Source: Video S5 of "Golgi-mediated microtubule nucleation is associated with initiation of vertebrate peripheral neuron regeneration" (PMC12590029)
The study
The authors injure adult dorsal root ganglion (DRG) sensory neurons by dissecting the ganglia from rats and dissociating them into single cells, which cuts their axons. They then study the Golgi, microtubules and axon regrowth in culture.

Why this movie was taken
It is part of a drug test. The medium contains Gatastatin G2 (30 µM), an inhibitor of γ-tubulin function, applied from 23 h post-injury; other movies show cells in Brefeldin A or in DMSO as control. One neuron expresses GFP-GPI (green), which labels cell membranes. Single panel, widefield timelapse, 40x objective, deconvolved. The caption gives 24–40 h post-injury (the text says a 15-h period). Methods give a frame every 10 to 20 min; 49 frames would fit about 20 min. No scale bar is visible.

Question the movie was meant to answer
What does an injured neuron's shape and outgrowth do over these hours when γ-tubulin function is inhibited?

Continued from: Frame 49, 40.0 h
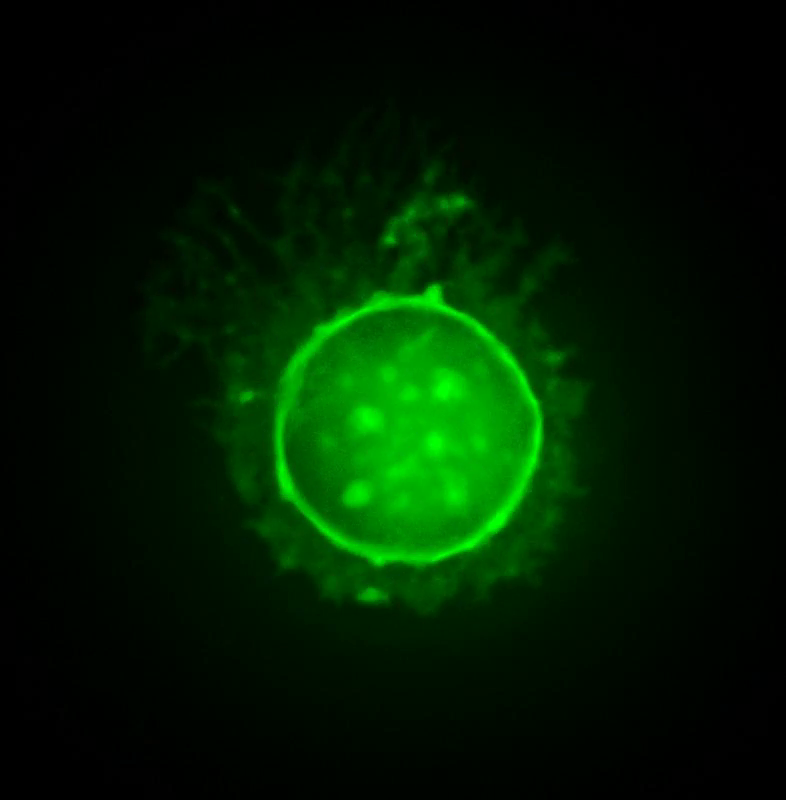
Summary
An injured sensory neuron needs actin to push out its edge, microtubules to stabilise a process, and secretory traffic to supply membrane. GFP-GPI shows the membranes, but not actin or microtubules directly, and overall brightness is equalised between frames, so it cannot report marker amount. At 24.0 h in Gatastatin G2, the neuron has a round soma and a thin, ragged skirt that is already wider on one flank. From about 26 to 32 h the soma bulges, rounds, sharpens into a corner and then rounds again, probably as cortical tension works against local adhesions; its centre shifts toward the bulge by about 5% of its width and is back by 40 h. Smaller peaks and corners between 33 and 39 h also disappear or soften, and a nub with a nearby internal streak remains at 40.0 h.

On one side, the skirt spreads slowly and almost steadily into a ribbed mesh, roughly doubling its reach from the soma, while the opposite margin hardly moves. The neuron therefore strengthens a lasting asymmetry in its skirt, but makes no axon. Inside, many small puncta and a ribbon give way to fewer, larger bodies.

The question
With γ-tubulin inhibitor present, this neuron keeps a rounded soma and forms no axon through 40.0 h. Its margin stays motile and advances broadly on one side (compare 24.0, 32.3 and 40.0 h), while its soma corners and peaks are transient (28.3–32.3 h). In the paper's companion movies, a neuron that is probably the vehicle control ends 49 frames with long, branched axons, and another, imaged in the basic regeneration experiment, stays round for more than nine hours and then extends a process within about an hour. So a long round phase is not itself abnormal, but the lack of any process after 16 hours differs from both. The descriptive question is answered clearly for this cell, the effect of the drug only partly. Loss of γ-tubulin-dependent microtubule seeding could leave actin-driven spreading without a stable process. A slow or unhealthy neuron could look similar, and so could another drug target: docking work found no strong preference of gatastatin compounds for γ-tubulin (PMC10046562). Microtubules are not labelled, the companion cells did not start from the same shape, and more cells are needed.

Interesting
1. The internal membranes coarsen: puncta and a curved ribbon at 24.0 h become fewer, rounder bodies, with the number of distinct spots falling from about 50 to about 25 by 36 h and then holding. Golgi reorganisation or endosome/lysosome swelling could explain this. I am fairly sure of the change, since the slight softening of focus is too small to halve the count, but unsure of its cause. Golgi and lysosome markers in z-stacks, with and without drug, would test it.

2. The skirt expands persistently on one side without becoming an axon. It spreads first beyond the soma bulge, where it nearly stops after about 34 h, and then mostly near the GFP-GPI-rich mesh. Actin-based polarity may continue while microtubule entry fails. The advance is clear; the mechanism is a guess. Imaging actin with EB3 comets, then washing out the drug, would show whether microtubules enter there and an axon follows.

3. Fine internal strands reach toward the soma surface three times, at different flanks: at the bulge near 27.3 h, near 36 h, and toward the final nub from 39.3 h. They could be membrane tubules on microtubules that survive the drug. The last one faces the flank that also carried the initial peak and the bright mesh (from about 27 h), so this could be a favoured site for adhesion or membrane delivery. My confidence is low. A microtubule label, adhesion markers and a pulse-released secretory cargo would separate these, and more cells would show whether the recurrence is chance.

